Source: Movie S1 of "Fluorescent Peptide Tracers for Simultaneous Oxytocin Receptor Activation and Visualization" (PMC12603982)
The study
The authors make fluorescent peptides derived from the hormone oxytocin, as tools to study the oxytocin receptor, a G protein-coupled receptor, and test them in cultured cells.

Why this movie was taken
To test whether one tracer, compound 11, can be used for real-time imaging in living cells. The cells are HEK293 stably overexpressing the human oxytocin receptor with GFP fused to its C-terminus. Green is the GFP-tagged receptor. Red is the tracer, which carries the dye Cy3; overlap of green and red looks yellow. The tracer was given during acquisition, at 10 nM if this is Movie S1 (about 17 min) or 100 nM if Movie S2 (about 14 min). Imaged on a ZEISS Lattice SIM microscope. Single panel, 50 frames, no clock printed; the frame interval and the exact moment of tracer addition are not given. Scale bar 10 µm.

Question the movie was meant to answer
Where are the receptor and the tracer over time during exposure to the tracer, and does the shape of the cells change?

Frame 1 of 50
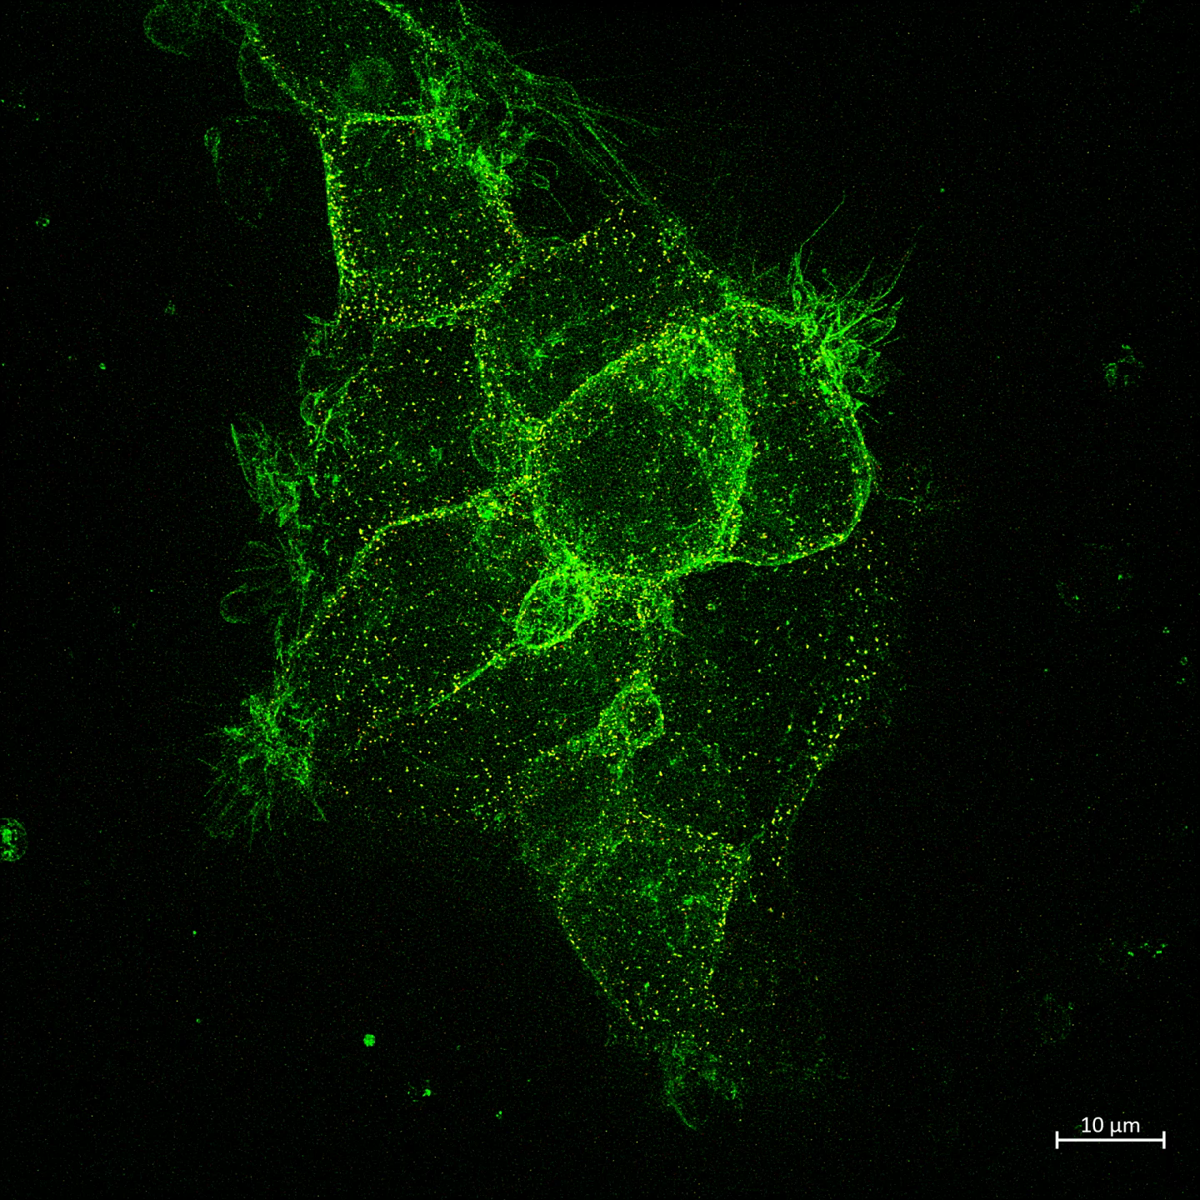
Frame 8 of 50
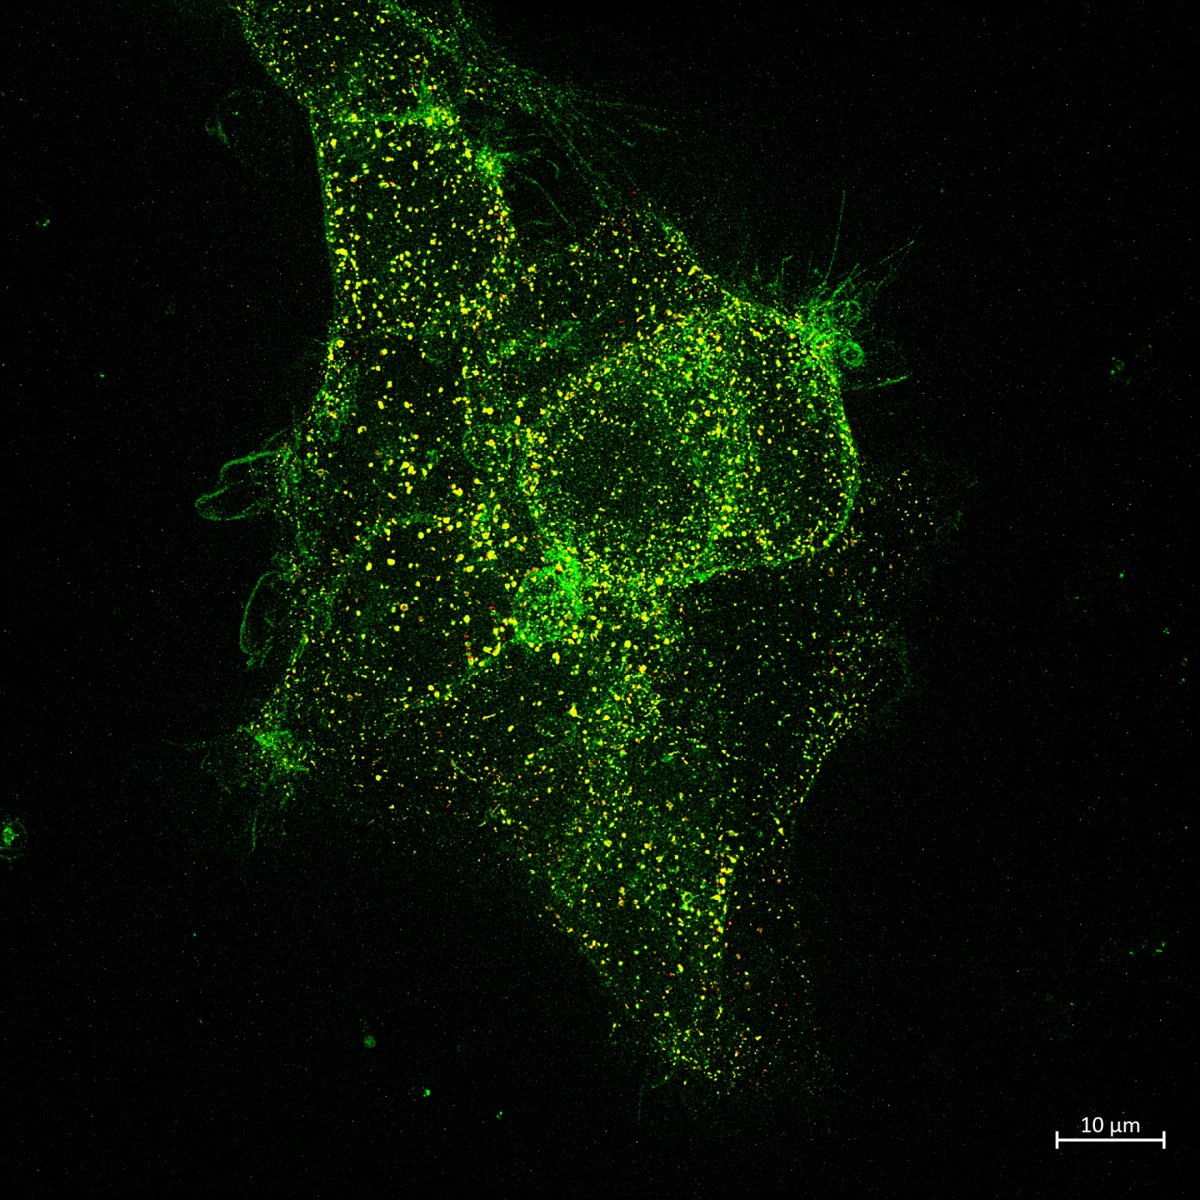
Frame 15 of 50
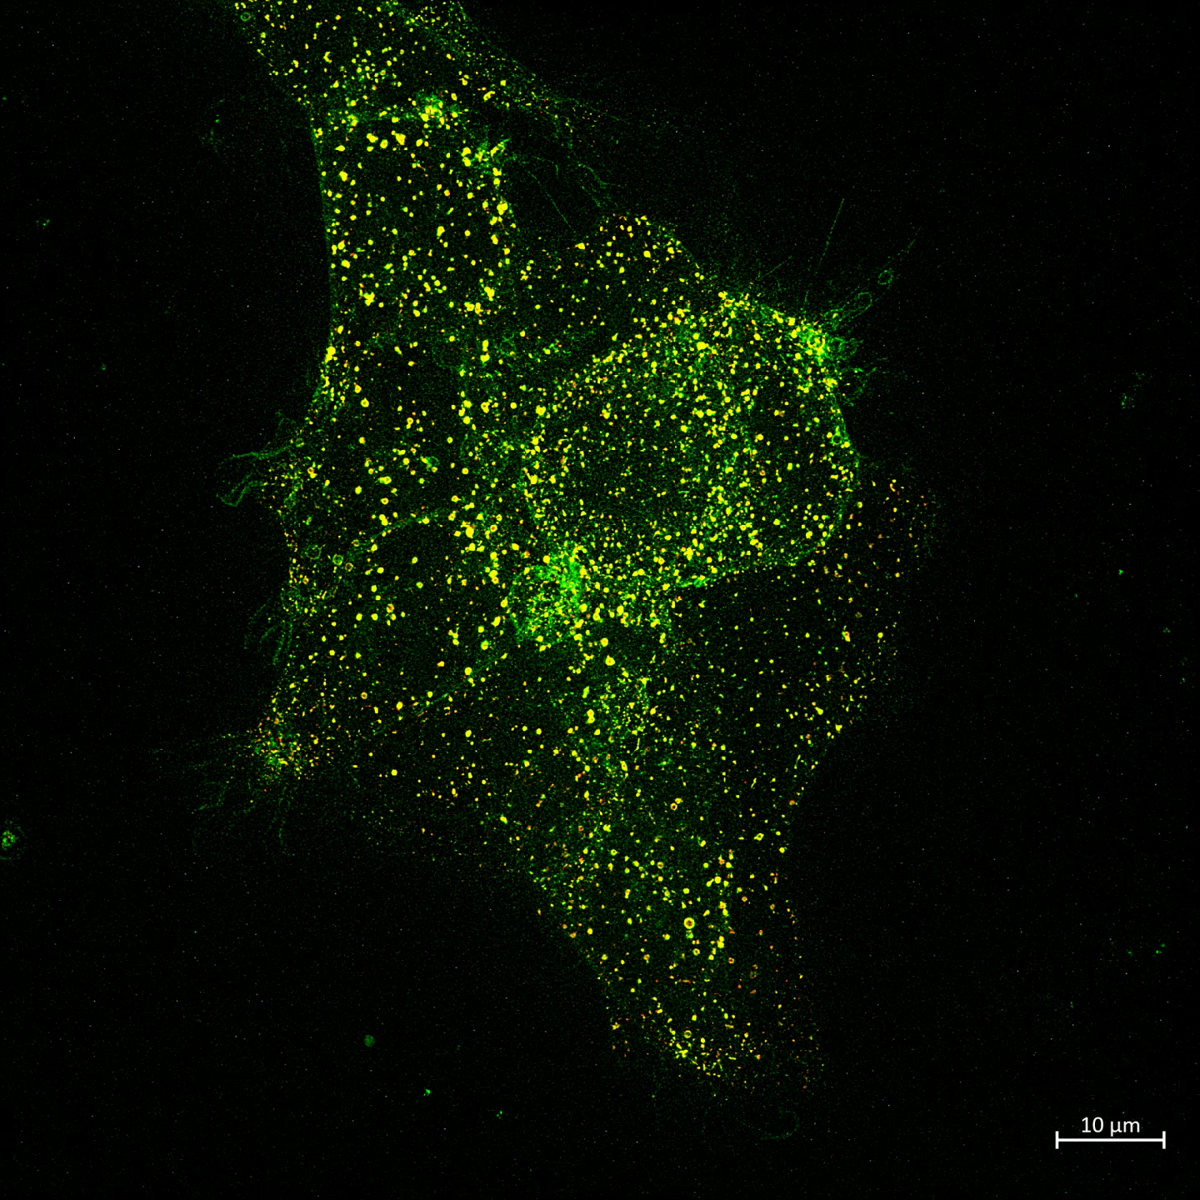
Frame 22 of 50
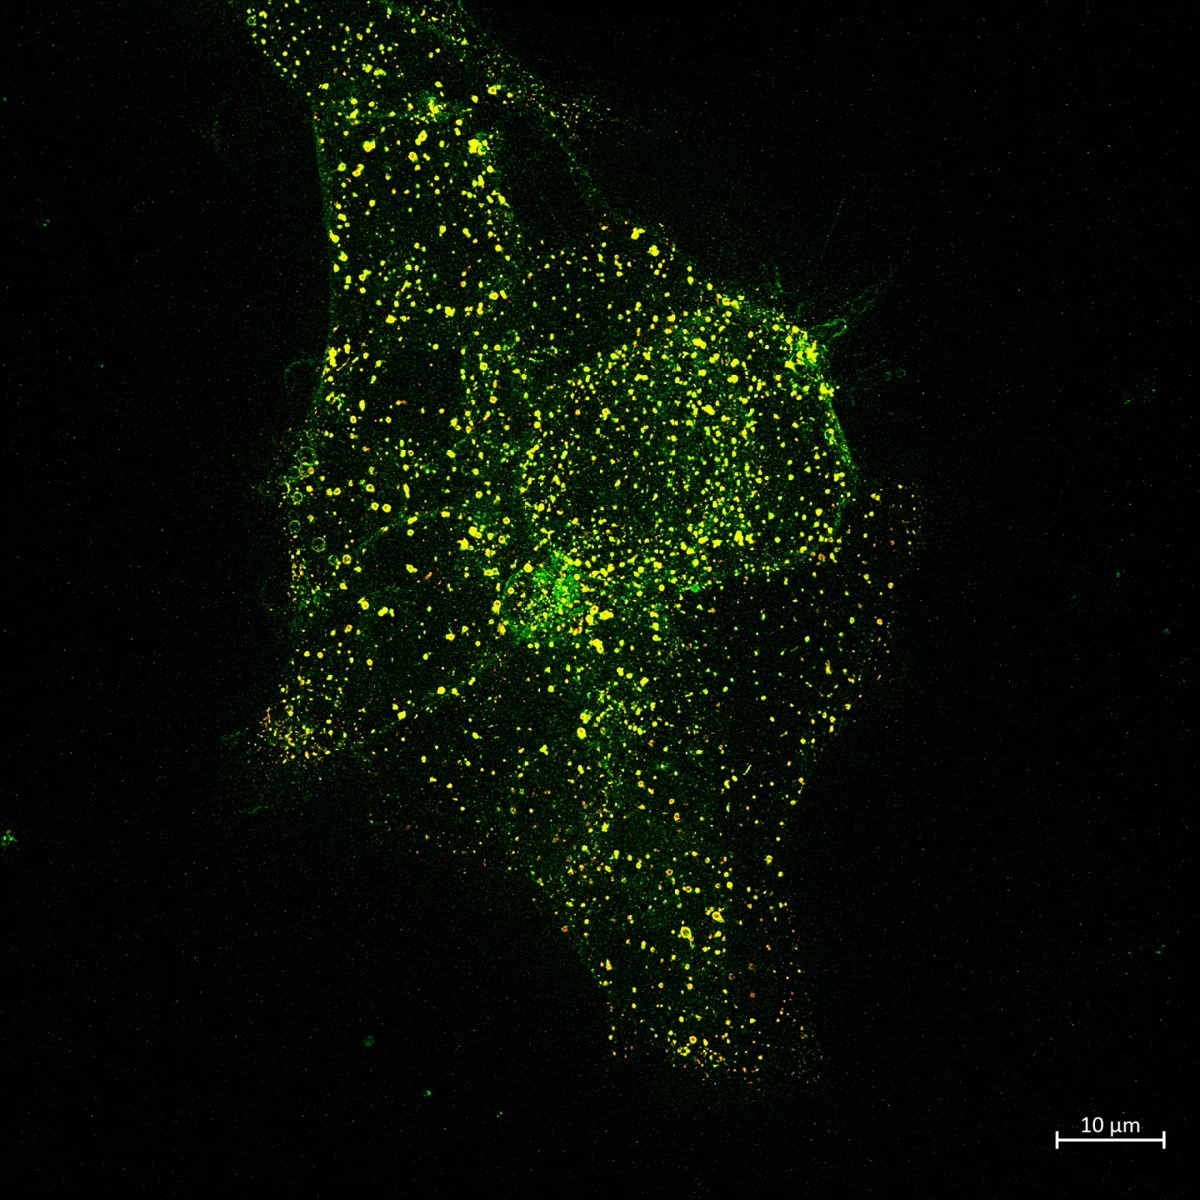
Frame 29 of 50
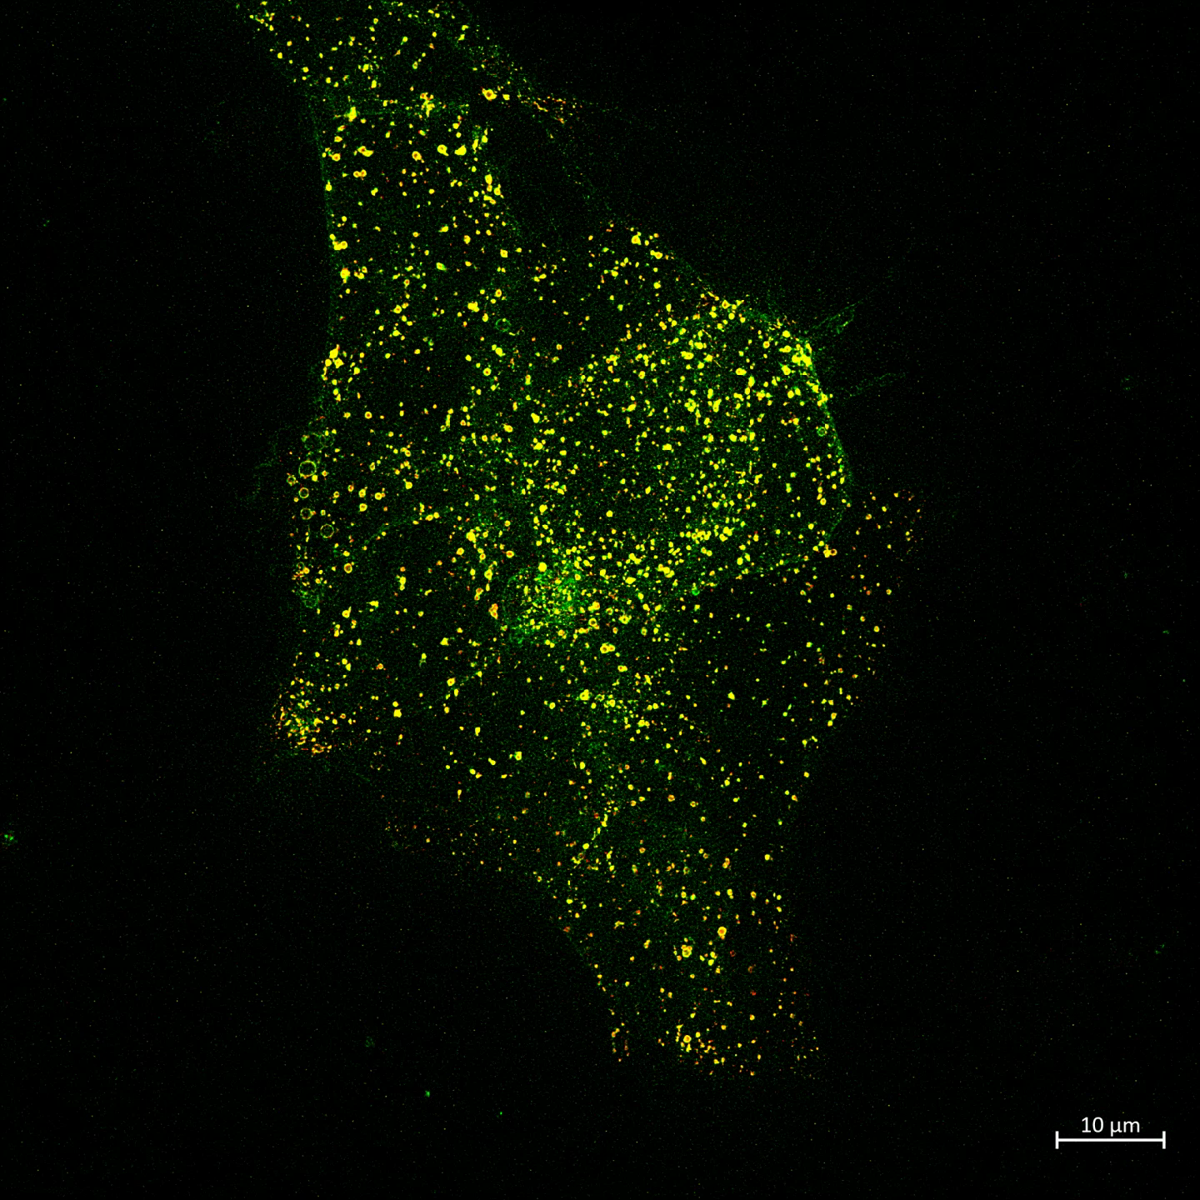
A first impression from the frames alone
Tracer is hardly ever seen painting the surface: receptor-rich protrusions and cell-free fragments stay Cy3-poor while puncta fill with both labels. Seen: at frame 1 and for many frames after, the brightest GFP membranes (tufts, loops, filaments, continuous borders) show little Cy3, and the fragments on the coverslip look GFP-only while they fade. Cy3 appears almost only in puncta. Established: a fluorescent agonist outside the cell should first label exposed receptor in proportion to its density. Inference, several options: tracer is scarce compared with overexpressed receptor (ligand depletion at nanomolar dose), so occupied receptors show only where endocytosis concentrates them; receptor in thin protrusions and fragments is in a low-affinity or uncoupled state; occupied receptors leave the surface faster than they build up; or the display threshold hides diffuse Cy3. If protrusion receptor truly binds less, the receptor would have a spatially distinct binding state. If not, the movie reports concentrated ligand rather than binding.

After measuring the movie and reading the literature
Tracer glows in dots, barely on surface
In one group of cells given a glowing oxytocin-like peptide, the peptide shows mainly in dots shared with its receptor; early on, the receptor-rich fringes carry a faint trace of it, somewhat less than flat membrane, a difference that a second movie did not clearly repeat.

What is missing comes first. Whether receptor in protrusions binds less needs raw unclipped images, blocked endocytosis and a no-tracer control. None can be run on this video, and the one comparable movie did not clearly repeat the protrusion deficit.

When a fluorescent agonist meets cells crowded with its receptor, one might expect the whole surface to light up. Here the eye sees green fringes and yellow dots. The pixels say this is half right, for one cluster of cells.

With the red channel brightened, tufts, loops, filaments and borders are faintly outlined from frame 1. Blue should be empty but follows green, so I subtracted it as compression leak. At matched GFP in frames 1-3, Cy3 per GFP is 0.013 in pooled fragments, 0.044-0.059 in four of four protrusion regions and 0.075 in puncta-free cell body, a reference inflated by blur and collapsed z-stacks. Peaks chosen on GFP alone agree: median 11 in the body, 5 in protrusions, 1.5 in fragments.

The deficit does not last everywhere. By frames 13-15 the lower-left tuft reaches 0.166, above the puncta-free body at 0.109; only the upper-right tuft clearly falls. Median protrusion peaks drop to 2 (13 peaks) while their mean rises, so a few spots gain and the rest do not. The edge fragment also gains Cy3 dots.

In the second live movie puncta gain Cy3, but filaments, puncta-free borders and one bright fragment have similar red. Another of its fragments is red from the first frame, so fragments are not a clean control. Figure S10 runs at 17-s steps, which suggests that the given movie is the 100 nM one. That weakens the scarce-tracer idea; affinity is about 2 nM.

The likeliest account is ordinary: bound receptor gathers in pits and vesicles, and a display clipped to zero in 57-65% of red pixels, after SIM2 processing, hides sparse surface Cy3. Clipping alone cannot give different red at equal GFP peaks, so something more differs: ligand per receptor, GFP dimming in vesicles, or processing. I cannot say which.

The paper already pictures green membrane beside yellow vesicles (Figure S10) and punctate tracer (Figures 5 and 6). The nearest known work I opened shows dopamine D2 agonists forming puncta while antagonists spread evenly. My few searches found no oxytocin-receptor protrusion measurement. What remains new is a small, early, unreplicated difference, scored low.

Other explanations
(1) Ligand depletion, about 7%. Figure S10 is spaced 17 s: 50 x 17 s = 14.2 min fits the 100 nM movie, 59 x 17 s = 16.7 min fits 10 nM, so this file is probably Movie S2 and s003 Movie S1, opposite to file order (inference). Red/green at frame 1: 0.24 here, 0.11 in s003 (background-corrected there only; scaling unknown). Well volume and receptor number are not measured, so depletion is unlikely, not excluded.
(2) Low-affinity or inaccessible receptor in protrusions or fragments, about 8%. For: about 2 nM affinity, so 100 nM should nearly saturate; typical protrusion peaks do not gain Cy3. Against: protrusions exceed fragments; deficit small, absent or reversed by frames 13-23 in some regions; not clear in s003; edge fragment fills.
(3) Pure display or SIM artefact with equal occupancy, about 15%. For: clipping, nonlinear processing, lines v dots. Against: GFP-matched differences. Needs raw data.
(4) Red on protrusions is GFP bleed-through or leak, about 5% here: R-B per GFP is 3-5x that of fragments. Not excluded in s003, where bright fragment B and filaments have equal red.
(5) Specks may be sealed, dead or unrelated green matter: not testable; concerns fragments only.

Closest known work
Nearest opened: PMC5589927: fluorescent dopamine D2 agonists form clustered puncta in CHO cells, antagonists stay homogeneous; NaBH4 separates surface from internalized ligand. Same: agonist concentrates in puncta. Differs: receptor, no receptor-GFP ratio, protrusions not in the passages read.
PMC11615292 (passages): PTH-receptor-arrestin complexes assemble in clathrin clusters. Differs: single molecules.
PMC12603982 (source, opened): same cells and tracer; green membrane and yellow vesicles already shown.
Abstracts only: PMC6716783 (GLP-1R nanodomain clustering), PMC8050779 (cholesterol and oxytocin-receptor affinity), PMC9719557 (Piezo1 depleted from filopodia).
Left as new: only an early 0.6-0.8x Cy3/GFP on 4 of 4 protrusion regions of one cluster, unreplicated.

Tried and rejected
Raw red on protrusions as binding: rejected until blue leak was subtracted. Red-defined puncta as sole reference: circular, so GFP-defined peaks added. Red/green shift as bleed-through test: uninformative, zero shift in protrusions. Claim that protrusions never gain Cy3: withdrawn, means rise and the lower-left tuft reaches 0.166. S10 matched to a crop: crop D looks similar, not proved. Fragments as clean no-binding control: rejected, since the edge fragment fills and s003 fragment A is red from frame 1.

